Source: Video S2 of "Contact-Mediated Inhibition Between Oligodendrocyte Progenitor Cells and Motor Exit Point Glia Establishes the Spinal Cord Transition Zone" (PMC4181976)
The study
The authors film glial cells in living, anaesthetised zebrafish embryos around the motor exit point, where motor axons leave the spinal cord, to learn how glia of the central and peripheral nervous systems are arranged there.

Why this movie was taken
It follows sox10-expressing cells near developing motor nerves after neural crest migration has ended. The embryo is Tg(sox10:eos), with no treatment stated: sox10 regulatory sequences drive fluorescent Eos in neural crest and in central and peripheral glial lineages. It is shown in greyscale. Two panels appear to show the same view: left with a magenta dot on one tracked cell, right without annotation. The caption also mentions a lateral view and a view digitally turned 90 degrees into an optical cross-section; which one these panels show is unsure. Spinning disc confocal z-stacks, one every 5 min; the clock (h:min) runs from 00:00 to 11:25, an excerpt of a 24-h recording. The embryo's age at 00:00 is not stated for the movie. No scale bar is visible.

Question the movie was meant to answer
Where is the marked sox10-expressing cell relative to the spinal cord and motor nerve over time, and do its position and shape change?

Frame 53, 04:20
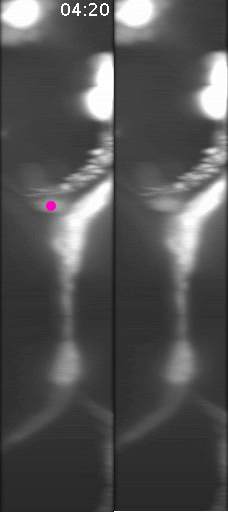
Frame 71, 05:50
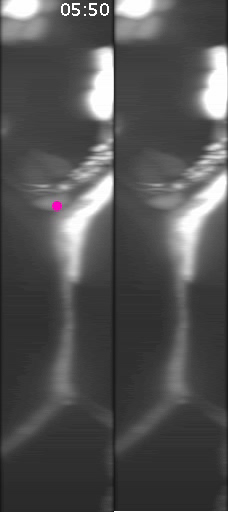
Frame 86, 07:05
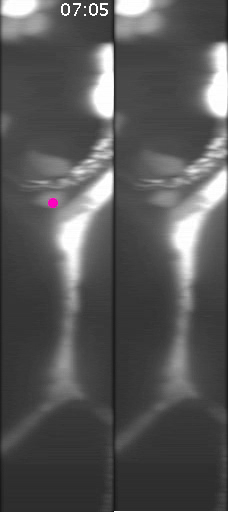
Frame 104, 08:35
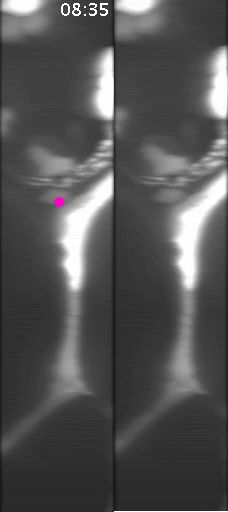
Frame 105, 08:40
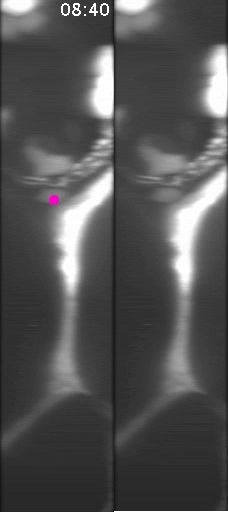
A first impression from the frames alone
A second sox10-expressing cell brightens in the vacated site, becomes angular, and stays inside. Seen: as the tracked cell drains outward, a much dimmer haze remains. It becomes a dome by 05:50 and a wedge by 07:05, then a bright angular cell with a dorsomedial lobe at 08:20-09:35, without visible crossing. Established: oligodendrocyte progenitors retract on touching MEP glia, and leave when these are ablated (PMC6190867). Inference: the exited cell may already be holding this neighbour inside, or its departure may have freed a niche. Ordinary reporter onset in a nearby progenitor is the simplest alternative.

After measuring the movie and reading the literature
A second glial-type cell lights up inside
At one zebrafish nerve exit, after a glial cell leaves the spinal cord, a neighbour just inside slowly turns on the same reporter and stays inside for the rest of the movie, most simply as an ordinary newly made oligodendrocyte progenitor, though its identity was not tested.

The tests that would settle the cause are missing: this movie has no olig2 marker, no nerve without an exit in the same view, and no ablation. What follows is one exit site in one embryo.

In a cross-section of a zebrafish trunk, a sox10-expressing cell leaves the ventral spinal cord and settles just outside, as a motor exit point (MEP) glial cell according to the paper. The first reader saw a second cell brighten in its place. That is real: the inner signal falls to about 10 grey levels at 04:30, leaves its baseline at 05:00 and reaches about 118 by the end, with flat empty cord beside it, and the same onset after sideways alignment. The body changes from dome to wedge to an angular form, and the lines of the cord edge stay between it and the exited cell.

Two details matter. A dim mass is already visible while the tracked cell is still leaving, so the site was probably not empty. And a further body above the second also rises, with its own shoulder in the profile that the first cell did not produce at equal brightness. I earlier counted a round dorsolateral body as another; it failed after alignment, so 1 of 2 tested bodies supports general onset. The nerve trunk also brightens 1.7-fold, so part of the rise may not be specific to this cell.

In Video S6, green relative to local background rises between nerves (1.12 to 5.27) at least as much as at them. That movie follows an ablation and its background steps down, so it supports general onset without proving it. OPCs are specified from 36 hpf and migrate mainly from about 55 hpf, MEP glia leave before OPC migration, and there is normally one MEP progenitor per hemisegment. An ordinary oligodendrocyte progenitor is therefore the simplest inference, about 65%. A sister cell is less likely, being 3 to 5 times dimmer than the tracked cell was.

The causal readings, that the exited cell holds this neighbour in or that its exit freed a niche, are not supported: only order is seen, and no contact or retraction is resolved. Staying inside is what the paper's own contact and ablation results predict (Figures 1, 8, 9, 10). Figure 2 shows the dim dome unlabelled and stops before it brightens. What remains new is an unremarked sequence at one site, best tested by filming olig2 and sox10 reporters at exit points with and without an exit: the paper saw exits at 58% of them.

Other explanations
(1) A dim neighbour moving into the displayed section while brightening: about 15%. The medial and lateral parts rise 55 min apart, which could be two cells or a shape change; cross-section depth cannot be checked. (2) Sister or remnant of the exited cell: about 7%. After exit the inner site is 10-20 grey levels against 50-65 for the tracked cell earlier, 3 to 5 times dimmer, and no division is seen; thickness could affect this. (3) sox10+ neuron or other non-OPC cell: about 7%; no marker excludes it. (4) Niche freed by the exit, or exited cell restraining this neighbour: about 4%; order only, 1 of 1 site, no contact or retraction resolved, and Video S6 onset is as strong between nerves. (5) Second MEP progenitor held back: about 1%; 0.08 extra inside per control hemisegment. (6) Display, drift or bleaching artefact: below 1%.

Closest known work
Nearest: PMC4181976 (source, opened): OPCs stay inside, contact MEP glia, retract, and exit when these are ablated. Same place and arrangement; does not follow reporter onset in the inner neighbour after exit. PMC6190867 (opened, passages): MEP glia exit before OPC migration begins, the same order; no single-site sequence. PMC7886336 (opened, passages): one MEP progenitor per hemisegment, 0.08 extra inside; other markers. PMC8473979 (opened, passages): OPC timing; no MEP relation. PMC9530849 seen in search listing only. PMC4691953 was not available, so a recalled progenitor-recruitment precedent is untested. Left as new: only the sequence at one exit site, exit by about 04:20 then rise from 05:00.

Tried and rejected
Brightest-ridge edge tracking and the second tracker after frame 105 failed; a smooth edge was used from a check. Half-maximum segmentation merged with the bright rim and is not used. The round dorsolateral body as a second independent onset: withdrawn, not reproduced after alignment. Video S6 green-pixel count: withdrawn, as it falls in the middle of the series (between-nerve area 2149 px at frame 6, 408 at frame 21) with a display change; replaced by a ratio to local background, for which the background also steps from 50-57 to 40. Glare as the cause of the third body: tested and not sufficient. Movies S3, S4, S5 as repeats: not comparable. Five searches found no report of this sequence, in open titles and abstracts only.

